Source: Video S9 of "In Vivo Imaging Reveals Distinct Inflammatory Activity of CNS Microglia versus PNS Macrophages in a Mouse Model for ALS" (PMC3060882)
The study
The authors use two-photon microscopy in living, anaesthetised mice to film microglia in the spinal cord and macrophages in peripheral nerves, in the SOD1-G93A mouse model of ALS at different ages, at rest and after a small laser lesion.

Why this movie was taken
It belongs to a set comparing control, preclinical and clinical mice in the superficial dorsal column, a part of the cord carrying mainly ascending fibres. This one is a 120-day-old (advanced clinical) SOD1-G93A mouse. Microglia and blood monocytes express EGFP (green to yellow here); projection neurons and their axons express EYFP, shown in red. A single axon is cut by a focused laser at 0 min; the lesion site shows as autofluorescence, marked by an arrow. A blood vessel containing monocytes lies on the left. Single panel, rostral to the left; each frame is a maximum projection of a z-stack, about 116 s apart, from -4 to 60 min (printed clock). Scale bar 20 µm.

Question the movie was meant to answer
What, if anything, do microglia in this region do before and after a single axon is cut in a mouse at this disease stage?

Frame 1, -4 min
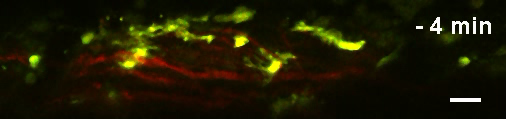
The system is a living dorsal column: ascending sensory axons labelled with EYFP, and the EGFP-expressing microglia that live among them, with EGFP-positive monocytes in a vessel at the rostral end. In healthy cord, microglia keep small cell bodies and fine branched processes that constantly extend and retract. When tissue is damaged, ATP released from injured cells and sensed largely through P2Y12 receptors draws those processes to the site within minutes. Cutting one axon will test whether that surveillance and directed response survive at day 120, after mutant SOD1 has driven long-standing inflammation.

Before the cut, the axons still run lengthwise along the cord, and the main one is traceable through the centre of the field without an obvious break. The microglia look far from the resting form: several have bulky bodies with a few short, thick processes, one is elongated, and others crowd together beside the axons toward the rostral end. This fits chronic activation, which probably leaves each cell covering less territory, although fine processes may be too dim to see in this projection. The compact, rounded rostral cells could be monocytes or microglia with few processes. One time point cannot show whether any of these cells are moving.

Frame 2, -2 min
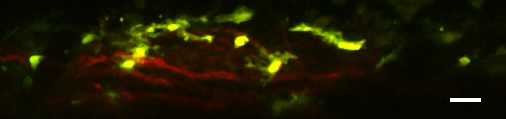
The microglia hold their positions over these two minutes before the cut, as expected for resident cells whose bodies are anchored even when their processes are active. The elongated cell, the crowded group toward the rostral end and the branched cell beside the central axon all keep their places and overall form, and the labelled axons remain continuous.

The branched cell's short arms look slightly rearranged, and the compact rostral cell is less round. These changes could be modest process or membrane remodelling, but they are small enough to come from a slight shift in focus or tissue position with breathing. In healthy cord, fine microglial processes visibly extend and retract on this timescale. Nothing comparable is clear here, which fits reduced surveillance in chronically activated cells, although two time points and dim fine processes cannot establish it. The interval gives a mostly stable baseline against which a directed response to the cut should stand out.

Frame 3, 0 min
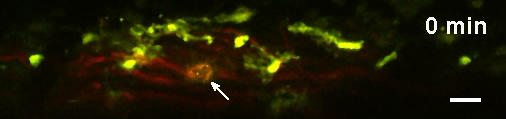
The laser has now cut the central axon, leaving a ring of damaged tissue roughly 15 µm across between the crowded rostral microglia and the branched cell. The ring's signal is autofluorescence from heat-altered material, so it marks the injury and is not a microglial accumulation. The EYFP of the central axon is interrupted here and fainter on either side, consistent with severing, though bleaching or a focus change could contribute to the dimming. The broken membrane probably releases ATP and lets calcium flood the axon ends.

No microglial body has moved toward the cut, and no process has reached it. The branched cell shows more of its short arms, including some on its lesion-facing side, but a small distant cell also became sharper, so a slight focus shift is the likelier cause. The absence of a response is uninformative this early: in healthy cord, processes take minutes to converge. The nearest labelled processes lie only about 20 µm away, within easy reach of a responsive cell.

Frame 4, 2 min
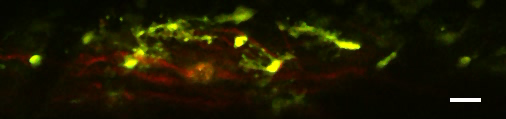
The microglia are probably already starting to turn toward the cut two minutes after it, although no process has reached the damage and all cell bodies keep their places. The branched cell's lesion-facing front has moved about 2.5 µm closer since 0 min, which is more than its drift of roughly 1 µm before the cut and in one direction. The elongated cell pushes out a new tip at its rostral end, and fine arms begin to fringe the rostral group. Each step is small and focus shifted a little around the cut, so one frame cannot prove a directed response. Microglia in healthy cord can also react this early, so the timing is plausible.

The lesion itself has changed from a crisp ring to a hazier, filled patch. The heat-altered material may be relaxing or a small cavity filling in, though defocus could look the same. The EYFP of the cut axon brightens a little just caudal to the lesion but stays about a third dimmer on both sides than before the cut, while an uncut neighbour keeps its brightness. The dimming therefore belongs mostly to the injured axon, perhaps through bleaching, loss of cytoplasm or ionic change. The stumps show no obvious dieback, and in other spinal cord studies fragmentation of cut axons usually takes longer than this.

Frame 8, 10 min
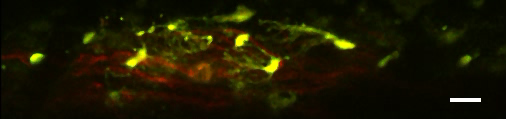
The microglia are now clearly answering the injury: they are sending processes toward it while their bodies largely stay anchored. The branched cell gives the clearest evidence, pushing its lesion-facing arms progressively forward by about 10 µm in 8 minutes and fanning them toward the damage. A dimmer cell lateral to it sends out a faint process at a similar rate. The elongated cell grows its rostral arm by roughly 10 µm, though only partly toward the cut, while its rear begins to draw in by about 4 µm. In the rostral group, thick arms away from the cut thin into beaded strands, while fainter, finer arms appear nearer the axons, so these cells are probably reallocating membrane and cytoplasm.

The advance far exceeds the baseline variation, so cells that looked rather still before the cut can nevertheless extend directed processes. Graded ATP acting on P2Y12, which drives actin assembly at process tips, is a likely cue, and nitric oxide is a second candidate because blocking its pathway suppresses injury-directed microglial responses in the superficial dorsal column (PMC3428282). About 1 µm/min is close to speeds reported in healthy brain, but the tips have not clearly enclosed the lesion, so the response may still be incomplete. The EYFP-labelled stumps show no clear dieback.

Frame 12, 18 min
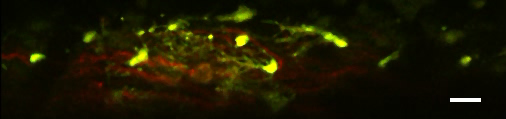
The microglia keep reaching for the injury, and at least two now shift cell-body contents as well as processes. The branched cell's lesion-facing arms gain several more micrometres in 8 minutes, carrying their faint tips close to the edge of the damage. The dimmer cell lateral to it brings its own process up to that edge as well, and its main EGFP-labelled mass slides roughly 8 µm the same way. The rostral group's fine strands thicken into a mesh nearer the cut, but no front clearly encloses it.

The elongated cell withdraws its rear by about 5 µm, mostly after 14 min, while the swelling at the base of its rostral process enlarges. Cytoplasm is therefore probably being pushed forward, perhaps by actomyosin contraction at the rear. A second arm, angled toward the branched cell and the lesion, becomes better defined and gains a bright tip by 18 min. This refines my earlier view that bodies stay anchored, although most still hold position, and true migration would need sustained displacement. Continued growth suggests that the purinergic cue persists or is being relayed. The EYFP-labelled stumps still show no clear dieback.

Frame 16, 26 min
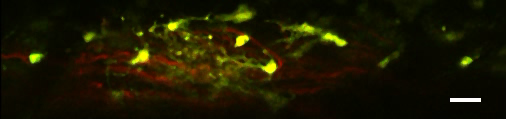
The microglia are now closing on the injury from several sides, and the response is shifting from reaching to gathering around the damage. Between 22 and 26 min, EGFP-labelled processes from the rostral group, some with rounded tips, thicken beside the lesion, while strands near a dimmer cell lateral to the branched cell become denser along its other edge. The branched cell's arms fill out more than they lengthen. The lesion's outline blurs as this mesh overlaps it; processes are probably covering debris and sealing the damaged area, but projection and focus prevent proof of wrapping or engulfment.

One rostral microglial body becomes rounder at its lesion-facing end as its tail thins, consistent with cytoplasm moving forward. The elongated cell shows this more strongly: its rear edge stays put, but its bulkiest part moves about 8 µm toward the leading end, so contents are flowing forward inside a fixed outline. Whether the nucleus travels with them cannot be seen. Convergence, with only partial shifts of body contents, suggests that directed motility persists at this stage. The EYFP-labelled stumps can no longer be followed well where the mesh covers them, but show no clear dieback.

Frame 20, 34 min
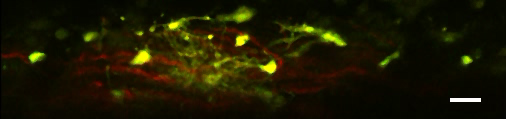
The microglia are consolidating around the injury: processes that arrived earlier are filling in and interweaving, while the cell bodies stay put. The clearest build-up is along the lateral edge of the damage, where thin EGFP-labelled strands at 26 min become a broad patch by 28 min and a compact knot by 34 min. Process tips from the branched cell, and probably the dimmer lateral cell, seem to be meeting there.

One of the branched cell's arms swells at its tip around 28 to 30 min, then the tip slims while gaining only about 4 µm. That is slower than the initial advance, as expected when tips near the source of the cue or meet debris. The swelling could be a membrane ruffle or an attempt at engulfment, but no cup or internalised material is visible. The rostral mesh rearranges and the elongated cell gains no clear ground, so the reach is levelling off. The EYFP-labelled stumps show no clear dieback, although the mesh now obscures their ends.

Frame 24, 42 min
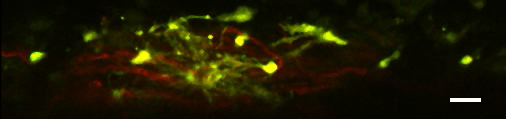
The microglia are turning the gathering around the cut into a denser, partly closed cover, mostly by thickening processes already there. A second EGFP-rich knot builds at the rostral edge, from a faint haze at 34 min to a compact cluster by 38 to 42 min. The earlier lateral knot repeatedly opens and refills, and together the two flank the damaged material. Local actin turnover and membrane spreading probably drive this, screening the debris from nearby axons, but no engulfment is resolved.

The branched cell's bright tip creeps less than 2 µm as its arms broaden, so advance has given way to anchoring at the site. A thin strand about 13 µm long becomes visible rostral to this cell by 38 min and persists, perhaps a newly recruited process or one brought into focus. The elongated cell's arms fluctuate without net gain. Most cell bodies stay put, but the dimmer lateral cell's labelled mass slides a further 5 µm toward the lesion. A faint round cell also passes along the dark vessel at the rostral end, probably a monocyte, without turning toward the cut. The EYFP-labelled rostral axon looks fainter near the mesh, but overlap or focus could explain that, so dieback remains unproven.

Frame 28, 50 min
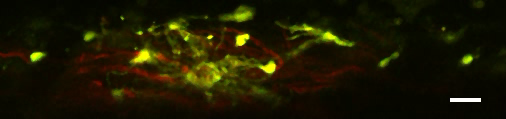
The microglia have closed their cover into a nearly complete collar around the injury. By 44 min the rostral and lateral knots join as an EGFP-rich ring about 20 µm across, surrounding a dimmer autofluorescent core, and it persists to 50 min with changing thickness. Enclosure probably isolates debris, but uptake is still not visible.

The EYFP-labelled axon leading into the ring from the rostral side now gives the first convincing sign of degeneration. Its smooth band breaks into separate swellings from 46 min, with dim gaps between them by 50 min. Calcium entry and calpain cutting of the cytoskeleton probably drive this, as in acute axonal degeneration described in other spinal cord injuries, although focus may exaggerate the gaps.

The elongated cell draws back its middle arm by roughly 8 µm but keeps the arm angled toward the branched cell, so it is selectively pruning its reach. The rostral cell's long strand pointing away from the cut dims, perhaps from thinning or focus, while its lesion-facing strands remain. Bodies stay put.

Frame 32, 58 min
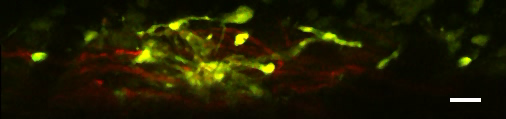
The microglia are filling in the collar around the injury. Its dimmer core stays visible to 54 min, turns into a granular, EGFP-rich mass by 56 min and holds several bright clumps by 58 min. Processes are probably spreading over the debris, but a focus shift at 58 min exaggerates this, and no uptake is resolved. The same shift sharpens the rostral cell's strand pointing away from the cut, so its earlier dimming was probably optical rather than withdrawal. The elongated cell's apparent loss of fine rostral arms at 58 min is equally suspect, but its thin tail lengthened away from the lesion by about 3 µm between 50 and 54 min, before that shift.

Near the rostral end, a compact EGFP-positive cell appears at 52 min, travels about 19 µm past a stationary neighbour by 56 min, changes shape and is gone at 58 min. This fits a monocyte crawling inside the vessel. It does not head for the lesion, so there is no sign of recruitment. The EYFP-labelled axon stays beaded through 56 min. From 52 min it also brightens just rostral to the nearest rostral microglial body, about twofold by 56 min, while an uncut neighbour hardly changes. Axoplasm is perhaps pooling there as degeneration spreads away from the cut.

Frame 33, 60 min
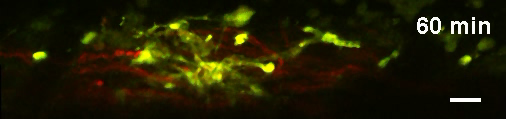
The microglia end the hour with their processes still massed at the injury, and little changes over these last two minutes. The bright clumps in the collar keep their places from 58 to 60 min among interlaced EGFP-labelled strands. They became obvious with the earlier focus shift, and this plane has not returned to the previous one, so the accumulation is real but the clumps remain weak evidence for uptake. The branched cell keeps its broad, lesion-facing arms. The elongated cell's fine rostral arms are still missing, while its thick arm toward the branched cell and its long tail persist. Those fine arms may have been withdrawn or may lie outside the imaged depth. The EYFP-labelled axon is now beaded just rostral to the nearest rostral microglial body, while little of it can be followed between that cell and the collar, where microglial strands overlie it.

At this advanced stage, then, bulky, probably chronically activated microglia still detect a single cut axon and wall it off with processes, probably guided by purinergic signals. Whether they do so more slowly or less completely than healthy microglia needs the control movies, and clearance of debris remains unshown.

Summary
Dorsal column microglia stand among EYFP-labelled axons and answer damage mainly by rearranging processes. ATP through P2Y12 probably steers them, with nitric oxide as a second candidate, since blocking its pathway suppresses such responses in the superficial dorsal column (PMC3428282). Before the cut (-4 to -2 min) these cells are bulky with few, thick arms, which fits chronic activation, and change little. The laser cuts the central axon at 0 min. The branched cell's arms probably start forward by 2 min and have gained about 10 µm more by 10 min. Processes converge from several cells by 26 min, form dense knots by 34 to 42 min, and join into a near-complete collar by 44 to 50 min. The mesh persists to 60 min, while the rostral axon segment beads from about 46 min.

Most bodies shift only a few micrometres, with two exceptions. The elongated cell's bulk moves about 15 µm forward, mostly by 26 min, then stays, and after 42 min a thin tail grows back rearward. The dimmer lateral cell's labelled mass slides roughly 20 µm toward the lesion and its old site empties. No engulfment is resolved.

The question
The movie answers the question partly. After the cut the answer is clear: microglia in this advanced clinical mouse detect one severed axon and send processes to it. The 10 min frame shows directed growth, 26 min shows convergence, and 42 and 60 min show a persistent mesh. Lesion autofluorescence adds some signal, but the connected strands are real processes. Before the cut the answer is weak: the cells look activated and rather still, but two time points and dim fine processes cannot measure surveillance.

The companion dorsal column movies suggest a slower but not absent response. EGFP within 10 µm of the lesion is half accumulated at about 33 min here, against roughly 10 min in the control and 13 min in the preclinical mouse. Tips here advance at about 1.2 µm/min, and the nearest labelled process starts about 20 µm away, whereas a control cell already lies beside the cut, so distance explains part of the delay. One movie per stage cannot establish a stage effect. In the clinical lateral column movie no comparable collar forms, so the response may differ by region.

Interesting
First, responding cells polarise. The branched cell loses its short arms facing away from the cut by 26 min, and the elongated and dimmer lateral cells shift their contents forward. Cells with few arms may fund a response by redistributing existing membrane. I am moderately sure, since focus varies. Volume tracking in 3D, with P2Y12 or myosin inhibition, would test it.

Second, a compact EGFP-positive cell only about 30 µm from the lesion stays in place and grows no lasting process, beyond a brief bulge at 16 min, while its neighbours respond. It could be a monocyte-derived cell or a microglial cell lacking P2Y12. The lack of a sustained response is fairly sure, but its identity is unknown. Fate mapping and P2Y12 staining after imaging would help.

Third, the axon beads after processes have arrived, and from 52 min it also brightens farther rostrally, where beads are visible by 60 min. Microglia could contribute, or calcium-driven degeneration could simply proceed alongside them. Beading is moderately sure, causation unknown. Axonal calcium imaging with and without microglial depletion would separate these.

